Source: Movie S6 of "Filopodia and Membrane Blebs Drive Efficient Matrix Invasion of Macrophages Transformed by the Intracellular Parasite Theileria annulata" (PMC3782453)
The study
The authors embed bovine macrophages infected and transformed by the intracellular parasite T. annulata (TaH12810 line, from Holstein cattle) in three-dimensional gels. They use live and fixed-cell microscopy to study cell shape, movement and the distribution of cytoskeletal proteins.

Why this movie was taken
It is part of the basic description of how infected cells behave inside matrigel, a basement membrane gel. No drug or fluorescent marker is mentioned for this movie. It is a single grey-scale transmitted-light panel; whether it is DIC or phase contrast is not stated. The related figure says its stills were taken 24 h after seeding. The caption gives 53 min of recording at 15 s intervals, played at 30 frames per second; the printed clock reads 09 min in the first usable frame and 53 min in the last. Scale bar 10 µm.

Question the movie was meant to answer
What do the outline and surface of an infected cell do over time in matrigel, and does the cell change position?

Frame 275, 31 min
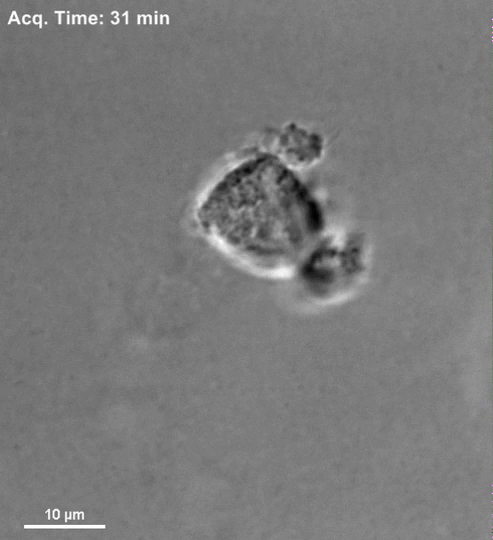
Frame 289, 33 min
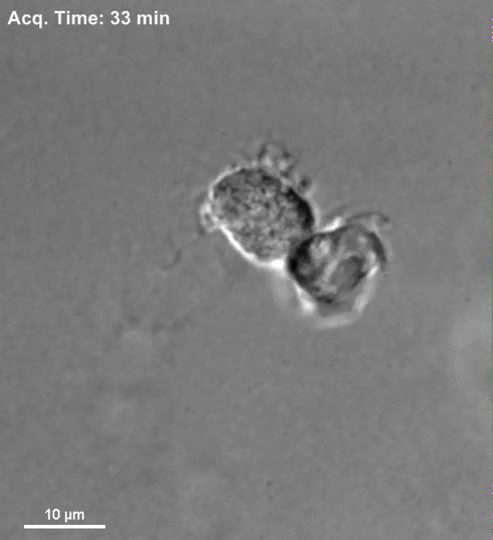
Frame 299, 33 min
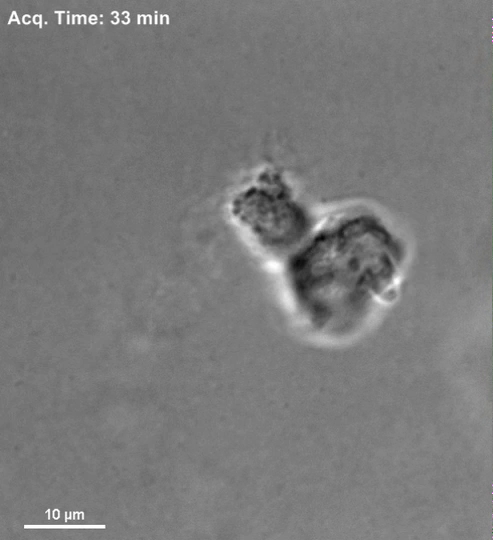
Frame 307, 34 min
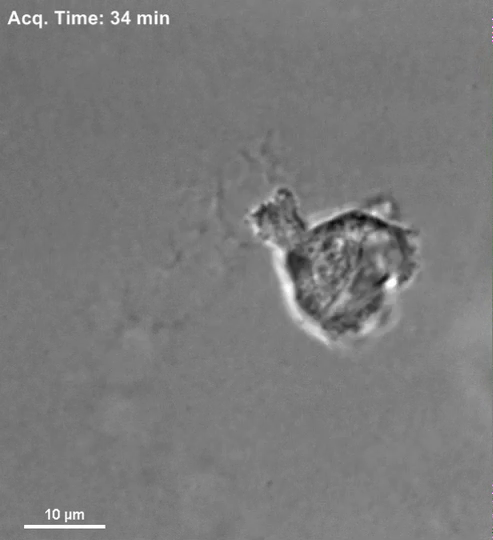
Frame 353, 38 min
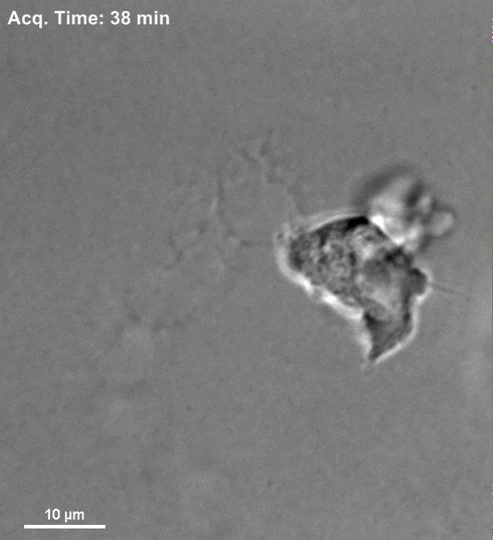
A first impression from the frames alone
The beaded crown collapses and fine strands appear where it stood, a possible moment of birth for the residue. Frames: at about 31 min the crown is a knobbly ball on a narrow base. It breaks into beads at about 32-33 min and dwindles. From frames 299-307 wisps lie at nearly the same place in the gel, and by frame 332 they belong to the stationary network. Inference: the strands may be beaded membrane or adhesion-rich remnants of a collapsed protrusion, and not only fibres drawn from a smooth rear. That would link blebbing or ruffling to shed material. Alternatives are gel deformed by the crown, or older strands revealed as the crown leaves and focus shifts. A trail left by a Theileria-transformed cell could carry membrane or proteases, but nothing here shows its content.

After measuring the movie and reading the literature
Thin gel lines uncovered where a protrusion withdrew
When one parasite-transformed macrophage pulled back a cluster of protrusions, thin fixed lines could be seen in the gel there about 30 seconds later, probably the wall of the hollow it had pressed into the gel, although bits of cell left behind are not ruled out.

What the strands are made of cannot be tested here: the movie has no membrane or matrix label. What follows rests on 1 crown collapse in 1 cell.

An infected macrophage squeezes from one hollow in matrigel into the next. On the side it leaves stands a crown of blebs and threads. The first reader saw it collapse, saw thin strands there afterwards, and suggested beaded cell remnants.

The sequence is real. Images are about 15 s apart. The crown withdraws over frames 276-294. Against an independent late template the site gives -0.11 at frame 288 and 0.78 at 294. Frame 291 (0.56) is no better than chance alignment (0.63), so 294 is the first secure image. Before the cell arrived strand amplitude was 0.006 +/- 0.063 (33 images), so older strands are unlikely, although focus then is not independently matched. The strands later hold position while their contrast falls by about a quarter. The crown hid the spot from about frame 183, so we see exposure; the moment of formation is unknown.

The link to beads is not supported. The knobbly ball's site is weak (1.17, with one faint line), against 3.54 at the stalk side and 0.41-0.69 in empty gel. Strands at least as strong lie along one body flank. So a collapsing crown is not the only source. In favour of remnants, crown threads overlie the later strand at frame 291.

The authors' Figure S1 uses this movie and draws the network as cavity boundaries; Figures 1 and 2 show cavity chains, and the text invokes matrix compression. Trail lines are visible by eye in 4 of 4 other transmitted-light movies; none was tested for crown collapse. In one other cell (S11/S13) the distal wall, sharp in phase, shows no ezrin-YFP; nearest the tail there is a small excess that glare may explain. Sensitivity to a single thin thread was not shown.

In labelled plastic gels, matrix stays densified where protrusions formerly extended, and channels outlast lysed cells (PMC6175826). A gel imprint of this kind is my best reading, about 65%; membrane threads (PMC11081009) hold about 20%. What is new is narrow: in one cell the lines are seen about 30 s after the crown withdraws. Nothing here bears on proteases or other content. A membrane dye with labelled laminin would decide.

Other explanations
1. Membrane threads or adhesion remnants (retraction fibres): about 20%. For: crown threads overlie the strand at f291; the strands fade; fibres from retracted protrusions are known (PMC11081009). Against: bead site weak; no waving in kymographs; no distal ezrin-YFP in one other cell, with limited sensitivity.
2. Gel digested locally at protrusion bases, leaving a wall: about 10%. Untested; no inhibitor or matrix label.
3. Older strands uncovered by focus or by the crown: about 4%. Against: amplitude 0.006 +/- 0.063 in 33 earlier images. Matching focus then is not proven.
4. Compression or display artefact: about 1%. Against: fixed background removed and lines persist to f529.

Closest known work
PMC6175826 (passages opened), nearest: cancer cells in labelled plastic basement-membrane/alginate gels. Matrix is densified where protrusions extend or formerly extended, stays so after retraction, and channels remain after cell lysis. Same: lasting imprint of a withdrawn protrusion. Differs: cell type, gel, invadopodia, direct matrix label. Left as new: only that, in one Theileria-transformed macrophage in matrigel, such lines are visible about 30 s after a crown withdraws.
PMC3782453 (source, text read): same movie and its cavity outlines; no exposure time.
PMC11081009 (passages opened): retraction fibres from the trailing edge or retracted lamellipodia or filopodia; the rival as a known kind.
PMC12887596 (abstract only): labelled retraction fibres in amoeboid Dictyostelium.
PMC2987823 (passages opened) and PMC3953445 (passages opened): Theileria-infected cell blebs and protrusions; no residue in the passages seen.

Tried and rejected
Whole-trail map of protrusion dwell against strands: discarded, because the mask included bright halos and counted the crown as body. It gave no strands in protrusion-only pixels, which cannot be used for or against.
Flank projection before f100 (sd 0.54, max 2.19): not a pre-existence test, as the cell was already entering.
Early spike at f30-57: body and halo then covered the site; no conclusion.
Pore strand C: early r up to 0.60 and confounded by the cell edge.
Correlation as sole evidence: rejected, since an empty patch reached 0.55 and a shifted position 0.63.
S13 region nearest the cell: +0.32 on strand, set aside for glare but reported.

